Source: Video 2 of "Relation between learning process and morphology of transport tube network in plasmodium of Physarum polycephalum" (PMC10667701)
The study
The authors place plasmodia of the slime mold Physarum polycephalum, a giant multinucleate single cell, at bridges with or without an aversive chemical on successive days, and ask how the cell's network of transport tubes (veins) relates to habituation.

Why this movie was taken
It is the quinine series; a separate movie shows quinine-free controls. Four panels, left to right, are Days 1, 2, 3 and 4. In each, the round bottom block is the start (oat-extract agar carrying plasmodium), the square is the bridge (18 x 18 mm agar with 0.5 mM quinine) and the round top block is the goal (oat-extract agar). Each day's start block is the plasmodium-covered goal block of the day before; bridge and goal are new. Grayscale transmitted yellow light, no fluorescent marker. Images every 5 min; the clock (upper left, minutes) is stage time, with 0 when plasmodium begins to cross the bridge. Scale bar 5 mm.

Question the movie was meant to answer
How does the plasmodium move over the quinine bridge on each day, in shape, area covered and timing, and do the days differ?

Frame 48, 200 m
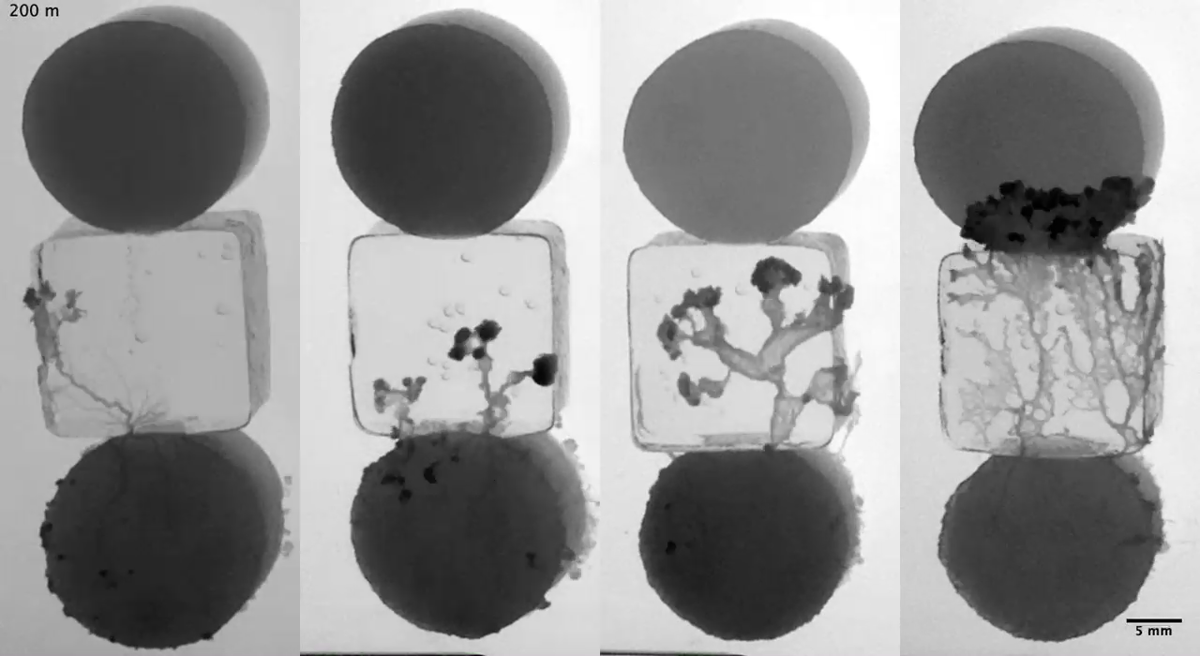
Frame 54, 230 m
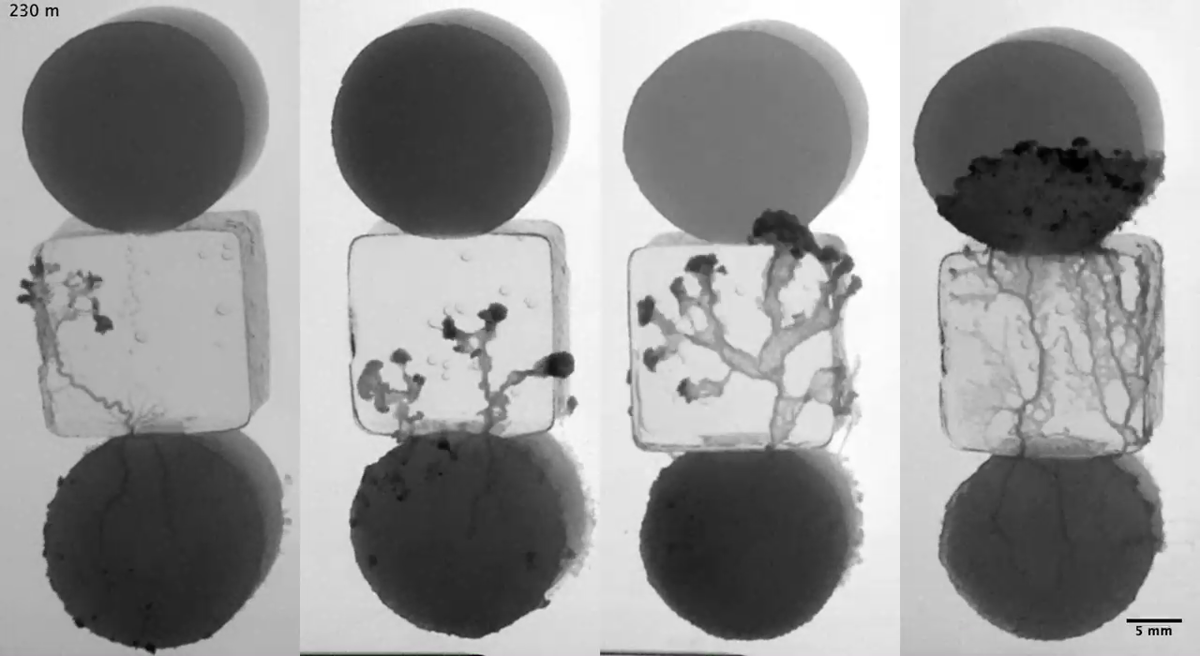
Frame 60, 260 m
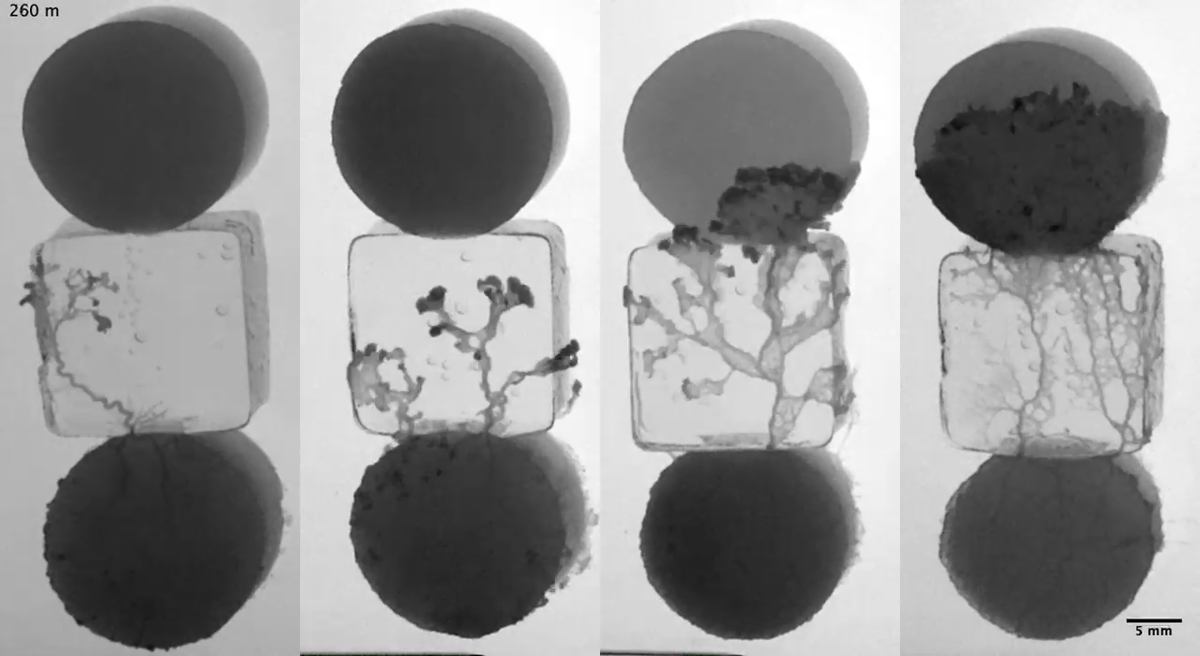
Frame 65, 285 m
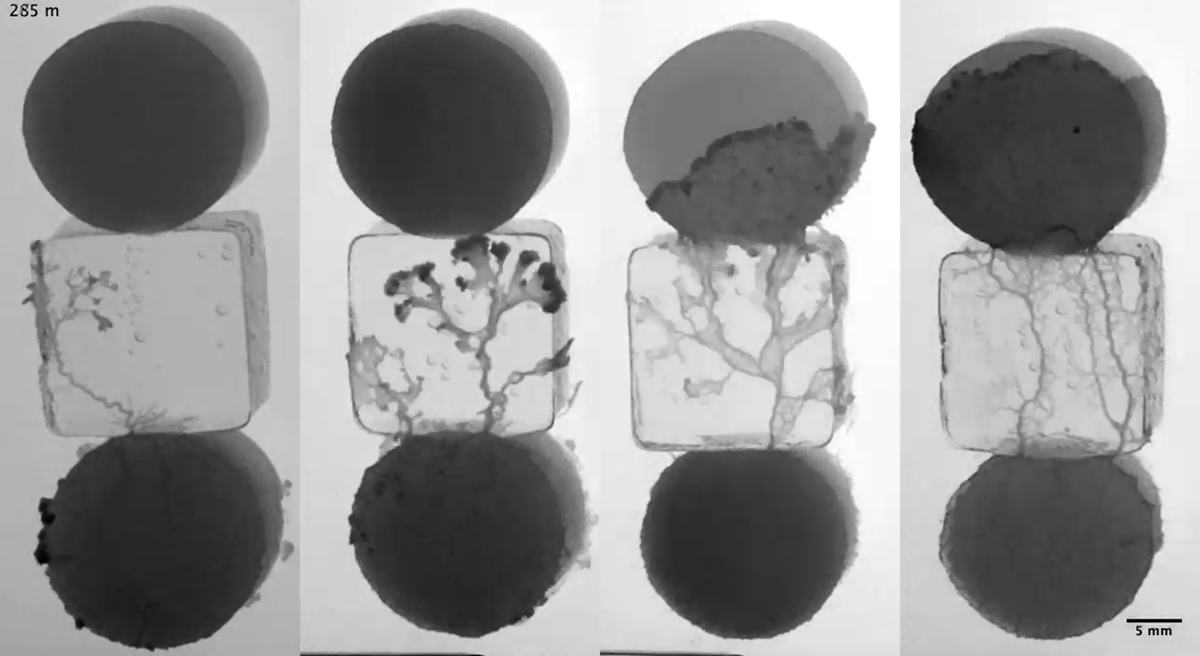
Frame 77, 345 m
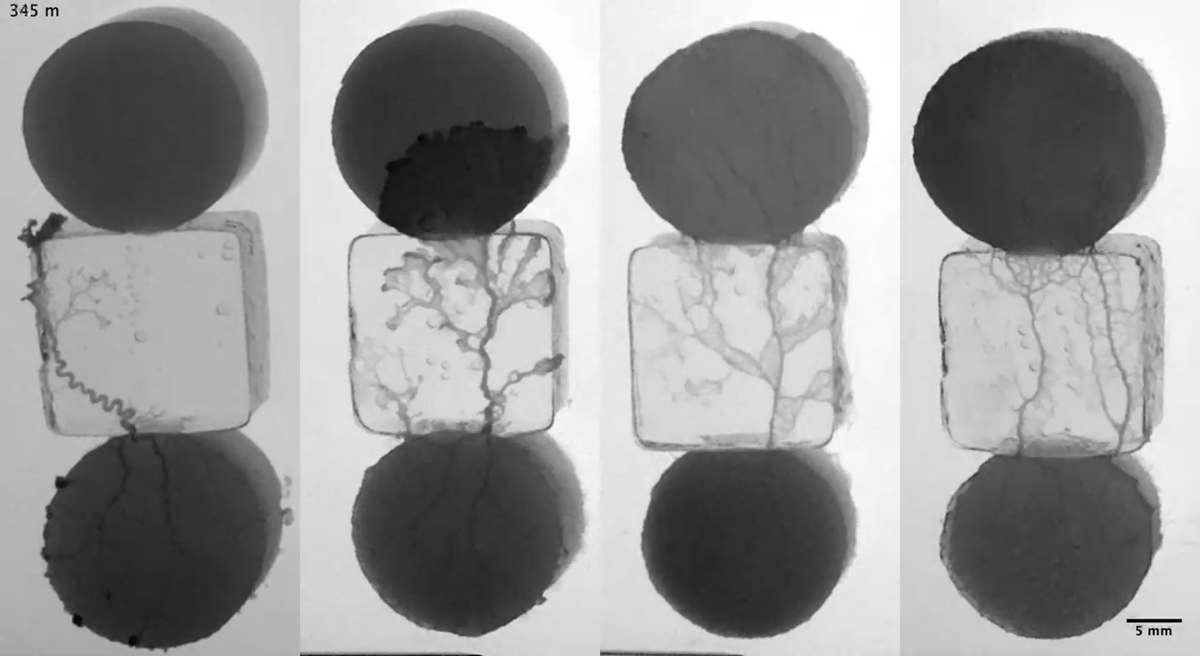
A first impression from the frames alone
One vein becomes a strikingly regular wavy line on quinine agar while its continuation on food agar stays nearly straight. Seen: the vein is gently zigzag by about 190-210 min, and by 325-395 min is thick with a series of roughly evenly spaced bends, about 1-1.5 mm apart by eye. It then thins and is resorbed still wavy. The start-block tubes in line with it darken over the same period but do not become comparably wavy. Inference: a pressurised or growing vein held at both ends and weakly attached along its length could buckle at a preferred wavelength. The confinement to quinine agar suggests that adhesion, slime or cortical stiffness differs there. The waviness is visible; the mechanism is not.

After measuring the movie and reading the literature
Slime mold vein lengthens into regular wave
In one slime mold crossing a bitter agar bridge, the single supply vein grew about 40% longer between two nearly fixed points and folded into a regular wave about 1.2 mm long; weaker waves also appear in some veins on plain agar, so the bitter chemical is not needed.

What could not be tested comes first: nobody cut the vein, changed adhesion or measured tension, so buckling is an inference. The strong wave is a single case, 1 of 14 bridge veins traced.

That case is real. On Day 1 of the quinine series the plasmodium crosses as one vein from the start block to the left bridge edge. Nearly straight at first, from about 310 min it deepens into regular bends, largest around 430 min, and is resorbed still wavy. In a fixed segment the straight-line distance stays at 55-56 px while the vein grows from 57 to 81 px. Bends are 1.2 mm apart by two methods, about three vein widths, and deepen in place. Drift is negligible.

The vein therefore lengthens between ends that hardly move, as buckling under excess length predicts; constant length, which would have refuted it, is not seen. Bending follows vein darkness slowly (rho 0.70 and 0.55), but the frame-by-frame link fails in the second method (0.15).

Quinine is neither needed nor enough. A marked rise in waviness occurs in 2 of 6 quinine veins (Day 1, and modestly Day 2) and 2 of 7 well-traced plain-agar veins, both Day 1 of Video 1; an eighth, in Video 5, behaves alike but is poorly traced in the final test. In Video 1 smooth veins turn finely wavy at 350-440 min and then straighten. The paper's Figure 9B shows a wavy control tube. Most veins on either agar bend little, and no strong wave appears in any other movie.

The controls also speak against simple pressure: there the bends appear in thin veins and fade with thickening (rho -0.09 and -0.45), opposite to the quinine vein. Growth, loss of contractile tension and twist cannot be told apart at 5 min and 0.09 mm per pixel.

The food-agar contrast is weak. One dim start-block tube stayed at 1.04-1.11 and goal veins are crooked but not regularly wavy. Veins there may be tethered by the sheet, and published averages make nutritive agar slightly more tortuous, not less (PMC7810851).

The paper pictures such tubes without remark (Figures 1D, 9B); Figures 2 and 3 add nothing, and its text analyses area, speed, orientation and connections. What is left as new is the time course of one vein lengthening by about 40%, with weaker relatives on plain agar.

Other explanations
1) Slackening of contractile tension: a strand relaxes and lengthens with no growth. Fits thin wavy plain-agar veins; fits less well the Day 1 quinine vein, which thickens. About 35% as a contributor; compatible with buckling. Untested.
2) Torsion giving superhelical bends that project as a wave. Top view at 5 min intervals cannot exclude it. About 15%. Untested.
3) Quinine alters cortex or adhesion. Not required (plain-agar waves; Figure 9B) and not sufficient (4 of 6 quinine veins little bent). About 10% as an amplitude effect.
4) Crooked path inherited from the front. Early kinks correlate 0.58-0.64 with the later profile, so they may seed positions; cannot give 40% added length. Under 10% as the whole cause.
5) Imaging artefact: excluded by stable chord, drift at most about 0.2 px, static bridge edge and bubbles, no duplicate frames.

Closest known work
Nearest opened on vein tortuosity: PMC7810851 (passages). Same: tortuosity of Physarum veins by substrate. Differs: network average, low overall, slightly HIGHER on nutritive than neutral agar (against the reader's food-agar contrast); no regular wave and no single vein followed in time.
PMC10667701 (source, opened): pictures wavy bridge tubes (Figures 1D, 9B); not measured or discussed.
PMC10234634 (passages): vein radius dynamics; passages found treat length as a fixed geometric quantity.
PMC13635908 (passages): circumferential actin in tubes; no waviness found.
PMC8414815 (abstract only): bent buckling of arteries, model.
Left as new: time course of one vein lengthening about 40% at fixed chord into a 1.2 mm wave. Eight searches found no report; older strand-mechanics literature is mostly outside open PMC, so absence is weak evidence.

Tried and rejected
First two tracings rejected: corner cutting and endpoints jumping to side branches. Day 4 quinine trace in a check jumped at its upper end; replaced in a check. Start-block trace after frame 97 dropped (low contrast). Frame-by-frame coupling of bending to volume rejected (rho 0.15). Thickening as the general cause rejected (opposite signs). Quinine requirement rejected. Outward spread of bends from the entry not found: both ends bend before the middle. Plain-agar spacing is near the pixel limit (10-12 px, spread about 6), so no wavelength-width law is claimed. Video 5 right vein in a check cropped at the frame edge and passed in only 4 of 26 frames, so it is kept out of the main count.

